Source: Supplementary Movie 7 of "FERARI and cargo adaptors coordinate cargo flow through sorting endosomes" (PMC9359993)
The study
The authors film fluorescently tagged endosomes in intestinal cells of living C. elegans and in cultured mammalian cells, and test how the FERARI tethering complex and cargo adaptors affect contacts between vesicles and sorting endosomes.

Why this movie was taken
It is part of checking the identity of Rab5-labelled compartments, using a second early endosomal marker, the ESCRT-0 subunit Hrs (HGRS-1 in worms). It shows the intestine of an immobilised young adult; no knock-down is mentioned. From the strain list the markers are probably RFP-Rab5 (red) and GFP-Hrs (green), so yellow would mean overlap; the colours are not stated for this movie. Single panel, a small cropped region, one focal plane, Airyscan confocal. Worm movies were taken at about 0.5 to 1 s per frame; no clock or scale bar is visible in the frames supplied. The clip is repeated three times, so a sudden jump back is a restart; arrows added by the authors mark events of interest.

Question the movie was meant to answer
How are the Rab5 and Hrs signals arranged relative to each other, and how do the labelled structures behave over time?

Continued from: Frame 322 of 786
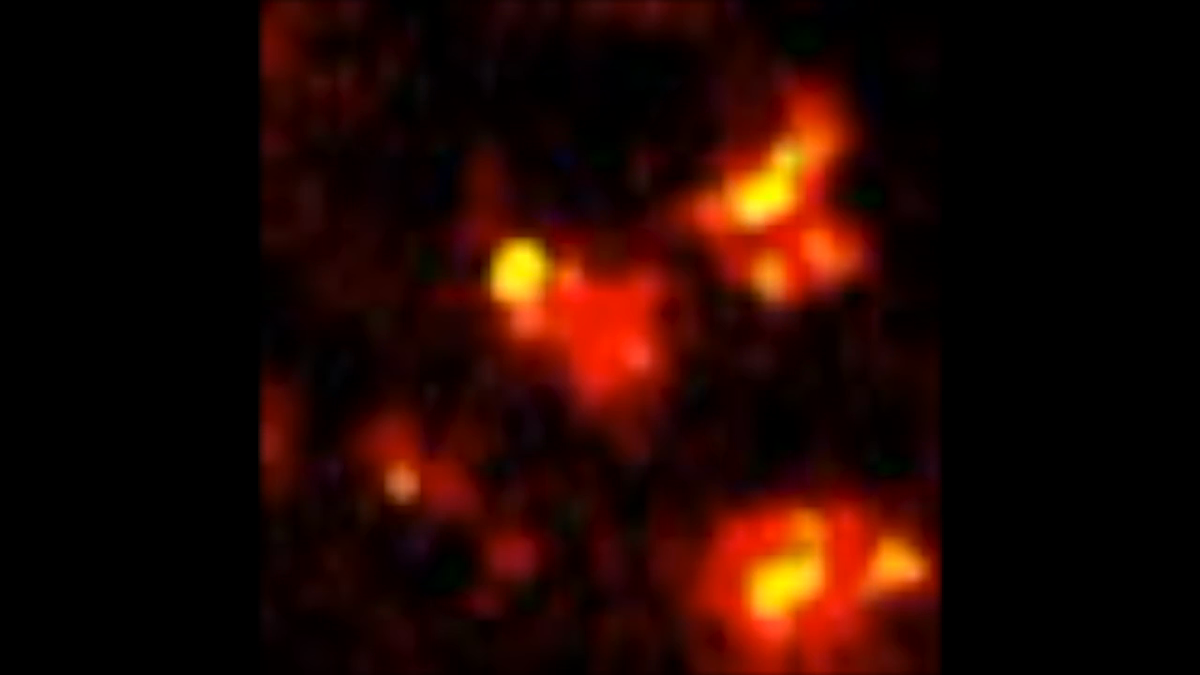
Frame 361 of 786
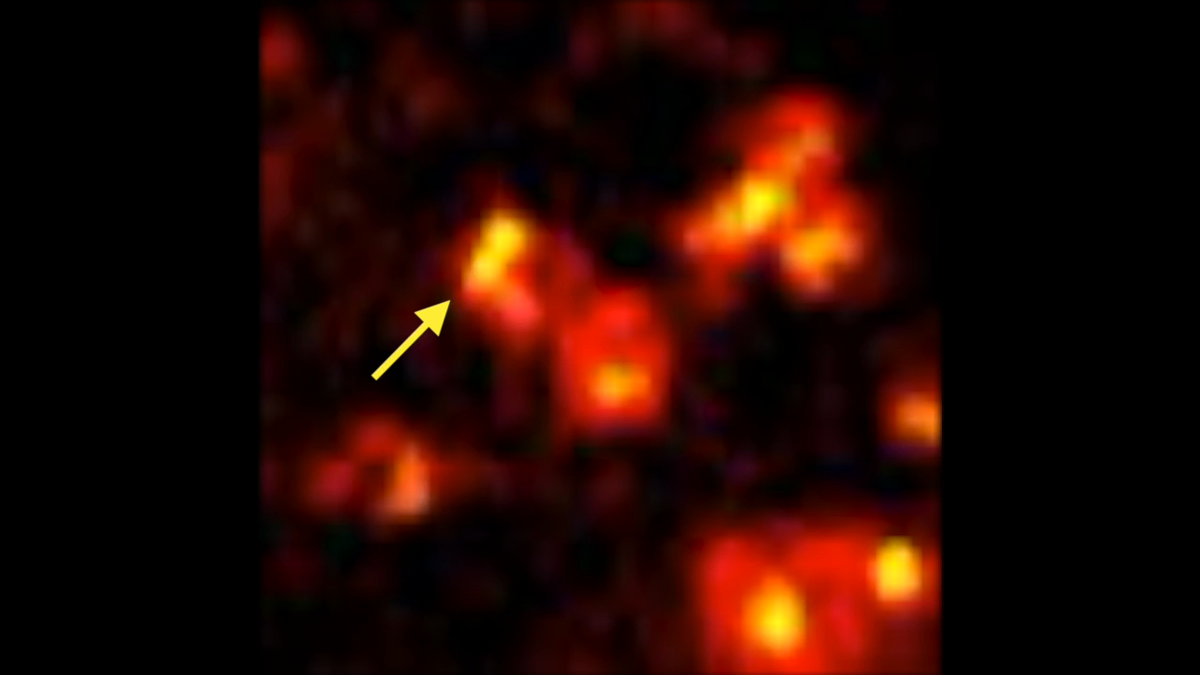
The central endosome meets, and probably takes in, a small vesicle arriving at its outer Hrs domain beside the authors' arrow. The vesicle comes into view as a Rab5 streak with almost no Hrs, rounds up and shows weak Hrs, backs off once, then touches the domain and is gone in the next acquired image. The domain becomes larger and brighter in Hrs as it disappears. Fusion is the simplest reading, but the gain exceeds what the vesicle carried, so focus or rearranging Hrs must contribute, and the vesicle could have slipped out of plane.

Before the vesicle appears, weak Hrs spots in the Rab5-rich body give way to a new Hrs patch at the end opposite the outer domain, probably by recruitment or coalescence. Only in the very last image does the outer domain, with a small Rab5-positive knob, pull away from the body. Rab5 signal still joins them, dipping no lower than in earlier narrowings that reversed, so this may be starting fission or another transient parting.

In the large neighbour's lobe, one Hrs patch fades, then the signal spreads and settles as one domain on the other side, still distinct from the main Hrs pool. That pool's brief swelling quickly reverses, so it is probably focus-related.

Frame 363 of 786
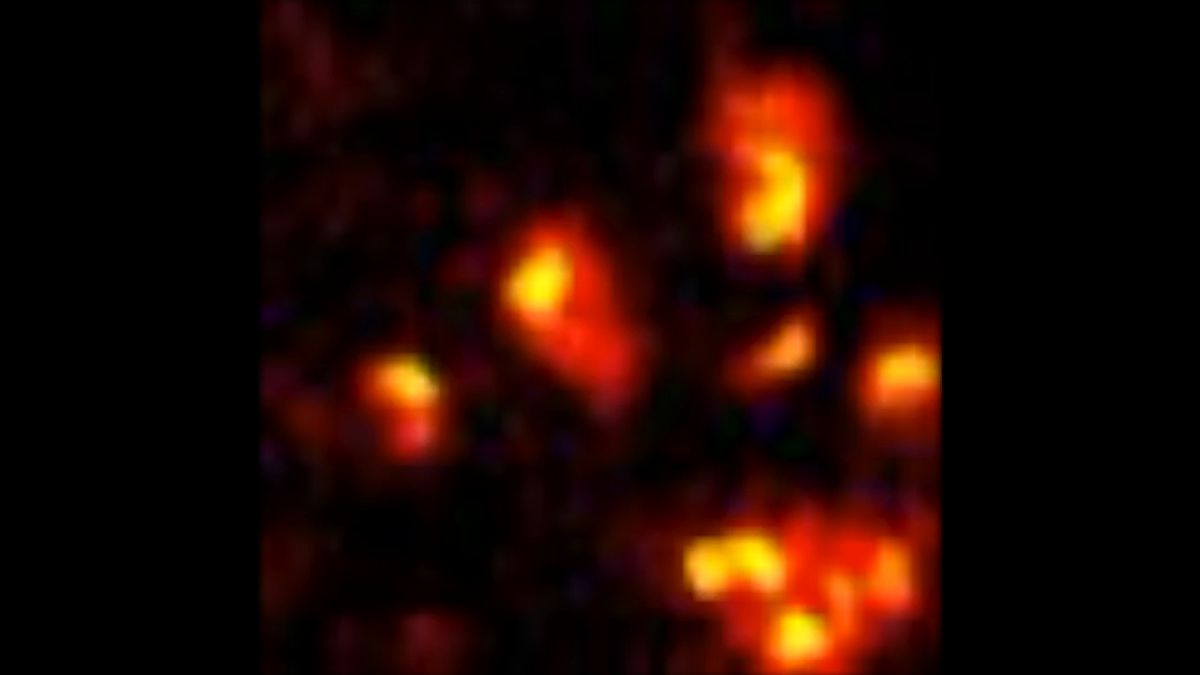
The endosomes did not rearrange here: the clip has restarted, so the simultaneous change in every compartment is not biology. The central endosome is again one elongated Rab5 body with Hrs at one end, the small compartment lies below the large neighbour, and the crowded group shows several Hrs patches, all as in my first note. One pass holds about 71 acquired images, so at the usual worm rate the whole sequence probably spans only about 35 to 70 seconds.

Comparing the start with the end of the pass, the central endosome goes from one Hrs domain to an Hrs-bearing piece beginning to part and a Rab5 body with its own Hrs patch, after meeting three smaller compartments on the way. The large neighbour's single pool becomes two. Hrs thus stays in discrete domains on Rab5-positive compartments while their number and position change, probably through coalescence, splitting and contact between endosomes. In human cells Hrs builds up on an endosome over about two minutes (PMC6062606), so most of these changes are too quick for slow recruitment and fit movement of existing Hrs better.

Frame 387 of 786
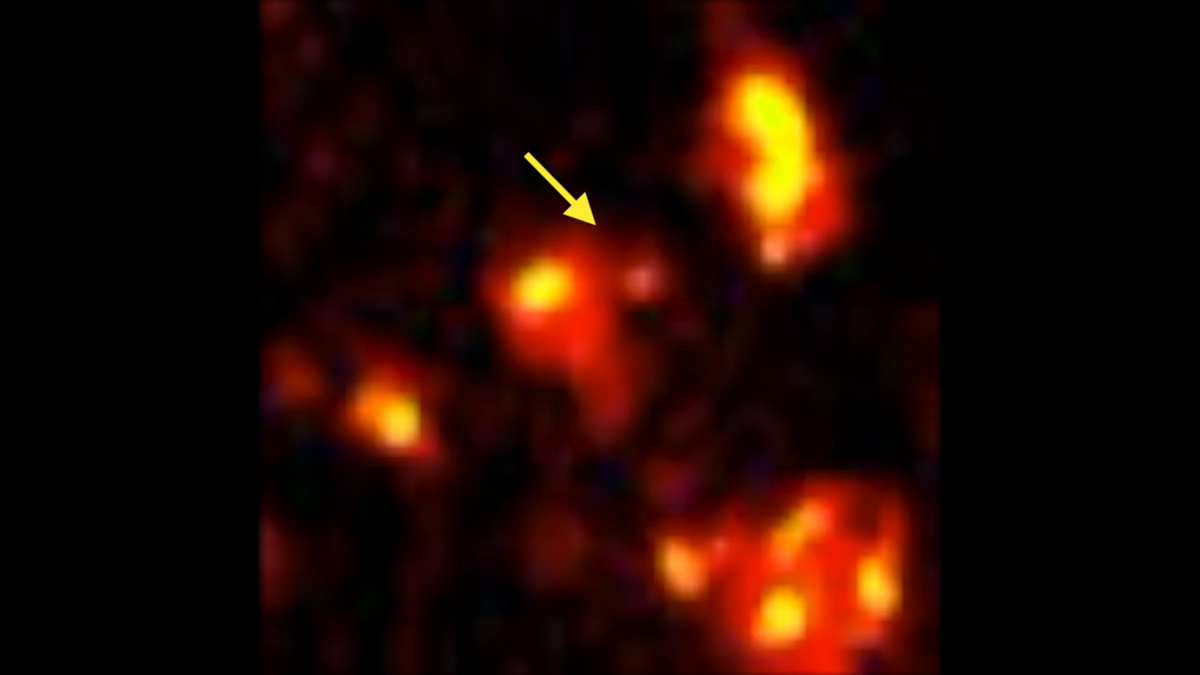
This is the same footage as the interval after my first note, so it adds detail but not an independent repeat. The small compartment below the large neighbour probably divides and supplies the vesicle that approaches the central endosome. It rounds up, briefly resolves into two spots, re-elongates, then becomes two dim Rab5-positive pieces with little Hrs. The piece nearer the central endosome shifts toward it, and a small vesicle then lies at its Rab5-rich flank by the arrow, while the other piece fades from the plane. The last step is fast enough that the vesicle's identity is inferred.

In the crowded group, an arched Hrs domain breaks up, leaving an Hrs-rich piece at the edge: probably the compact compartment that later travels. This suggests that it starts as part of, or docked to, that group. The large neighbour's second Hrs patch strengthens over several steps before joining the first, favouring recruitment or coalescence, though rotation remains possible.

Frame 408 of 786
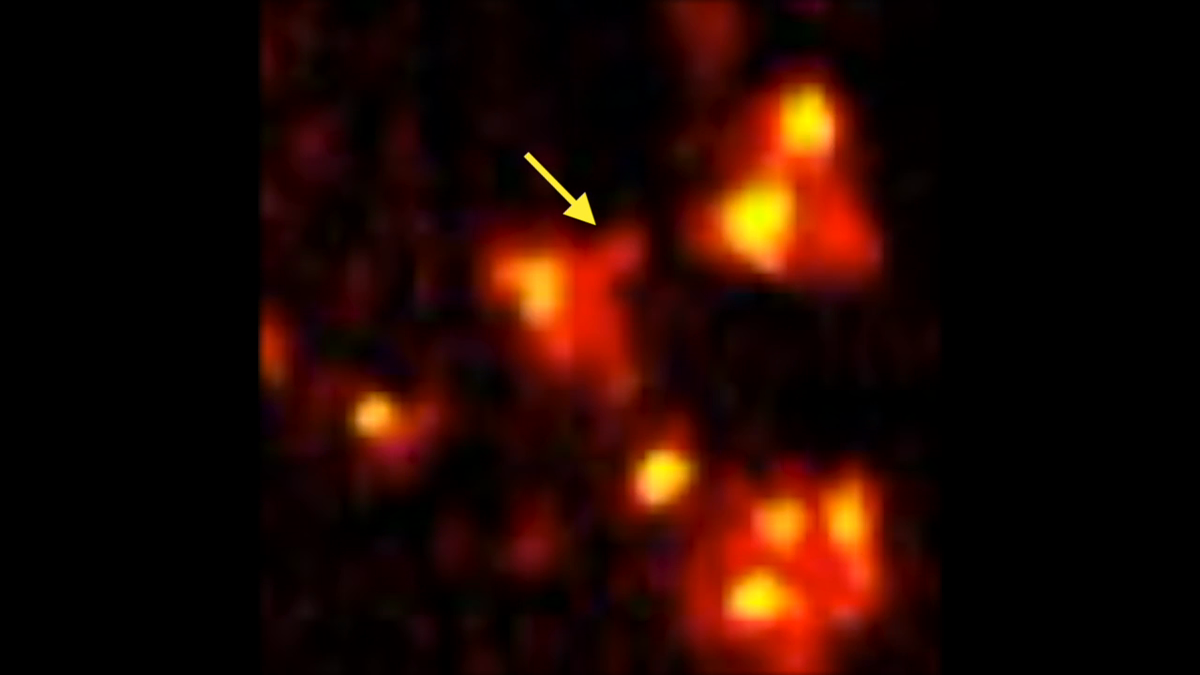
This is the same footage as the interval ending at frame 196, so it refines that reading without repeating the experiment. The compact Hrs-rich compartment leaves the crowded group in steps. It stretches toward the central endosome with a Rab5-positive leading tip, stays linked to the group, then pulls free and rounds up with a thin Rab5 fringe. Stretching before release suggests a pulling force, perhaps from a motor, against a tether or a membrane neck.

The central endosome's thin Rab5 tail points toward this compartment from early on, and its tip briefly looks like a separate dim bead before the tail is continuous again. In some images a faint Rab5 strand spans most of the gap between them, so a thin tubule or tether may already link the two, but no Hrs crosses and the bodies do not meet. The small vesicle's gap closes early, and its projection then persists on the Rab5-rich flank.

In the large neighbour, the Hrs band holds together for most of the interval, then narrows and splits quickly while Rab5 signal broadens beside it. This fits domain splitting or a turn of the endosome.

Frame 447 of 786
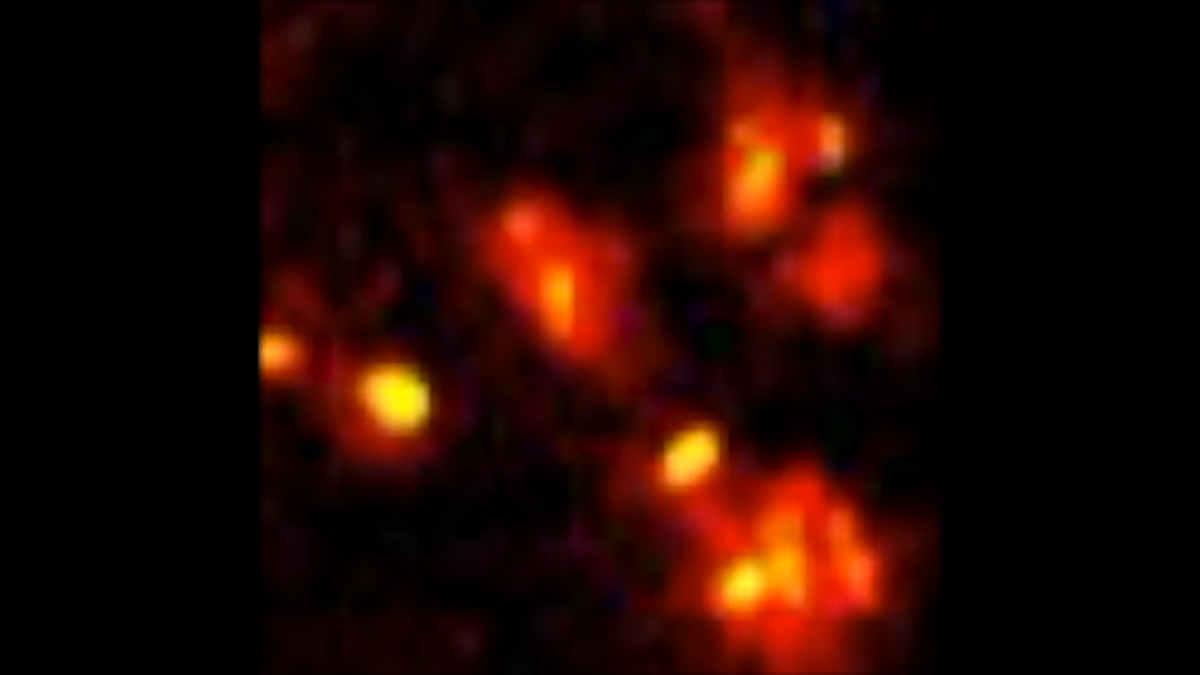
The large neighbour reshapes its Hrs domain and parts from its Rab5-rich lobe, in footage already seen in the interval ending at frame 235. The lobe first rounds up behind a narrowed waist while the two Hrs patches are still separate, then broadens back against the body as the patches join into one band. It draws away for good only as the band thins and breaks. The second parting coincides with Hrs break-up but the first does not, so the two need not be one remodelling event; a turning endosome or undocking could explain either.

The band's far end becomes a weak Hrs-bearing arm, then a small side spot. The side compartment I later described as joining the main body therefore probably came from it, making that event a rejoining.

In the central endosome, the projection broadens early and blends into the body while Hrs thins into a strand and then weak spots, consistent with membrane mixing and Hrs redistribution. A dim, low-Hrs Rab5 strand and spot then sit beside the same flank, partly separated, before that outline smooths, so some membrane may be released and recaptured. The compact Hrs-rich compartment remains near the crowded group, linked by faint Rab5 signal at the end.

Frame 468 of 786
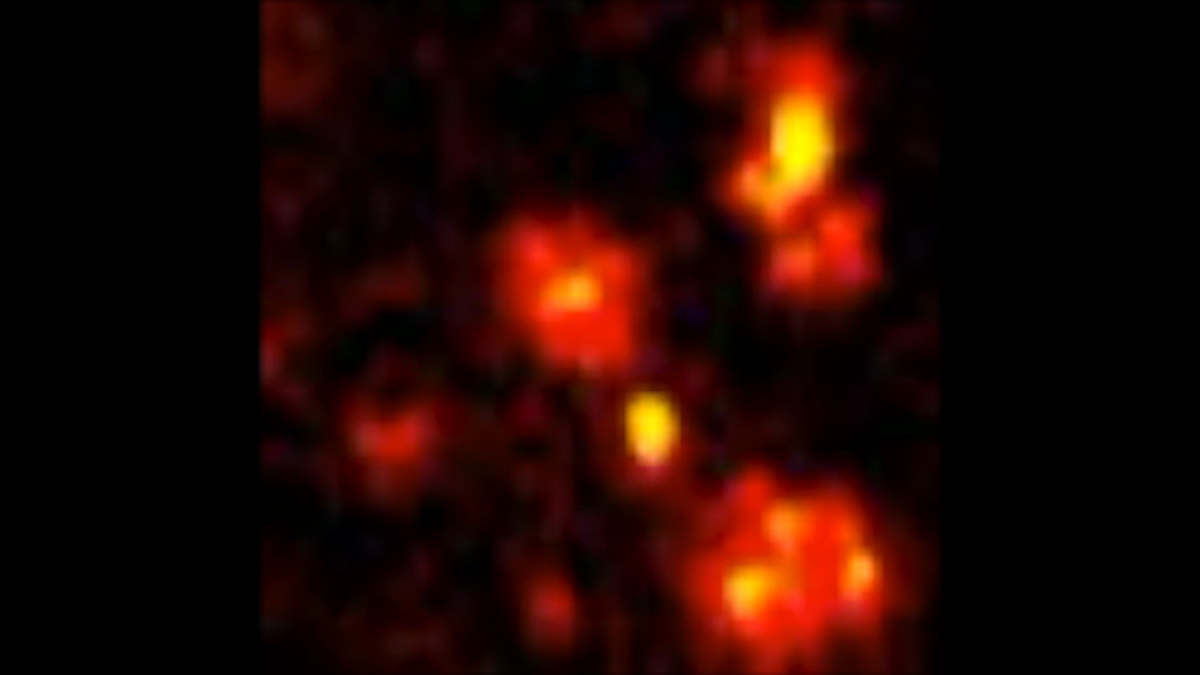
The compact Hrs-rich compartment makes contact with the crowded group before leaving it, in footage already seen in the interval ending at frame 256. It first edges closer until the two signals abut, while two Hrs patches inside the group draw together beside the contact. It then pulls away quickly toward the central endosome, leaving a dark gap. Slow contact followed by rapid release suggests a tether giving way, perhaps under motor pull; exchange of material is possible but not visible.

In the large neighbour, the side spot loses most of its Hrs and joins as a Rab5 knob before the main Hrs domain arches toward it and condenses. This suggests Hrs rearranging after the membranes meet, though a turning endosome could look similar. The lobe's weak Hrs changes shape along its edge over the same steps without reaching the body's pool.

The far-side compartment stays bright, then drops abruptly within about one acquired image as another small Rab5 spot appears nearby, which favours a focus change over gradual Hrs release.

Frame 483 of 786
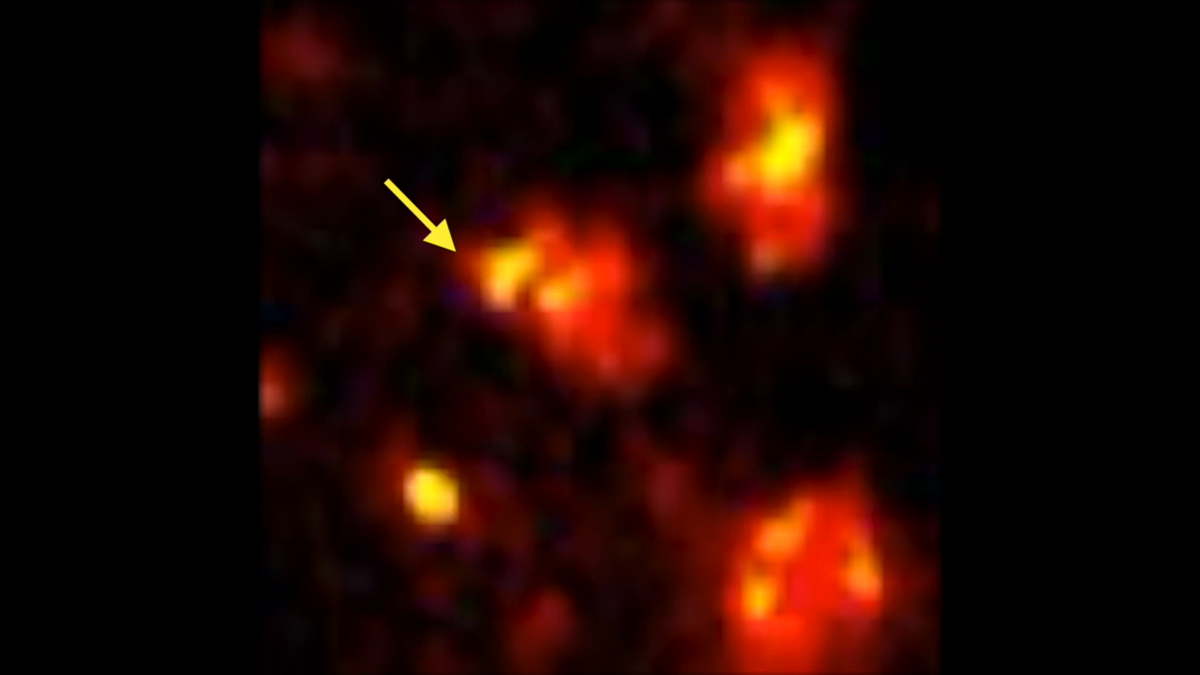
The central endosome captures the compact Hrs-rich compartment, and Hrs then appears at the opposite flank, in footage already seen in the interval ending at frame 271. The compartment stretches into a thin strand, and its Hrs signal weakens while Rab5 bridges it to the endosome. It then recoils into a bright Hrs cap on the flank it touched, forms a band with the resident patch, and splits into two domains, the outer one brightening by the arrow. Only a handful of acquired images separate contact from splitting, so this probably takes seconds. The total Hrs afterward is within roughly a third of what endosome and compartment held together beforehand, so the endosome's gain is mostly what the compartment brought. In human cells Hrs recruitment takes about two minutes (PMC6062606), which also favours rearrangement of existing assemblies. Fusion with domain movement would explain it, but so would a docked carrier rolling around the surface.

The large neighbour's lobe gains a clearer Hrs patch before rejoining the body, so Hrs need not come from that contact.

The far-side compartment regains Hrs unevenly over several steps, compacting as it brightens, so Hrs coalescence is as plausible as a return to focus.

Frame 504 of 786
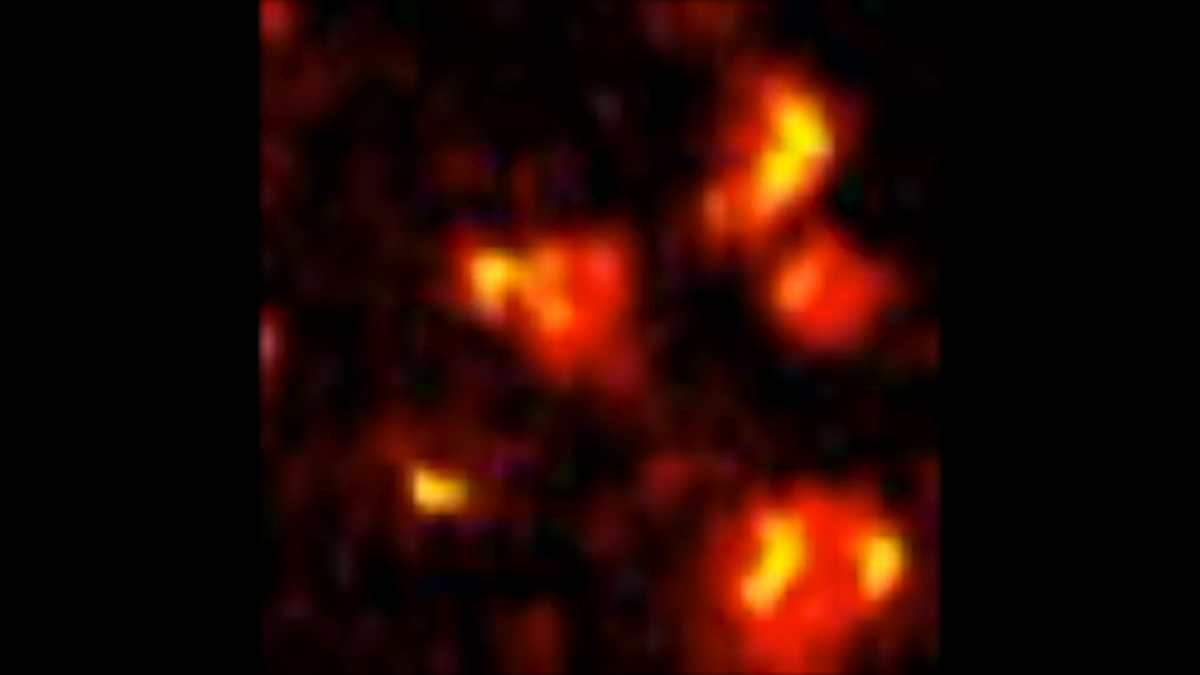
The large neighbour pinches a small Hrs-bearing bead almost off its Rab5-rich lobe and takes it back before parting from the lobe, in footage already seen in the interval ending at frame 292. Weak Hrs already marks the lobe's tip; the tip narrows into a knob, rounds up, then blends in again, and Hrs stays on that side as the lobe departs. The bead therefore probably came from the lobe rather than from elsewhere. This resembles incomplete budding, although a docked vesicle could look similar. Meanwhile the body's Hrs elongates, sends out an arm toward the central endosome, and then weakens there.

The central endosome's outer Hrs domain separates quickly, but Rab5 signal between the two returns within about one acquired image, while their Hrs stays apart for several more before a band relinks them. Rab5 contact without Hrs contact favours a tether or unresolved neck over free release.

In the crowded group, the patches on one side regroup repeatedly before forming one domain, supporting coalescence of existing Hrs assemblies.

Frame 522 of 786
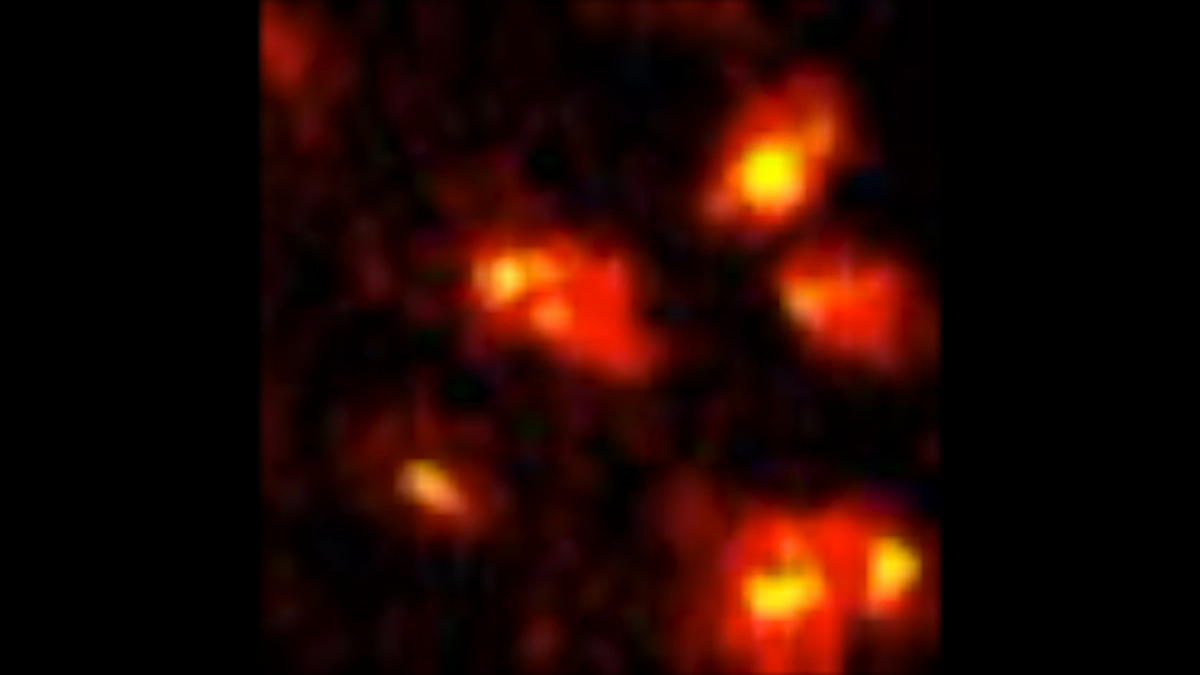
The large neighbour gathers its Hrs from both ends, in footage already seen in the interval ending at frame 310. Its strong far-end patch moves inward as the arm toward the central endosome shortens. The band forms between consecutive acquired images, then rounds up over the next few. Rab5 still extends into the vacated far end beside a thin Hrs remnant, so Hrs appears to move relative to Rab5 membrane. Convergence from both sides favours coalescence of existing assemblies over simple rotation, though tilting could still foreshorten the band.

The lobe's Hrs switches sides almost image by image, which suggests a turning compartment or very mobile patches rather than steady recruitment.

The central endosome draws its outer Hrs domain back, while its Rab5-rich body stretches into a blunt low-Hrs projection on the opposite side. This restores polarity, perhaps preparing a recycling tubule, but no carrier leaves. The crowded group keeps two opposed Hrs domains.

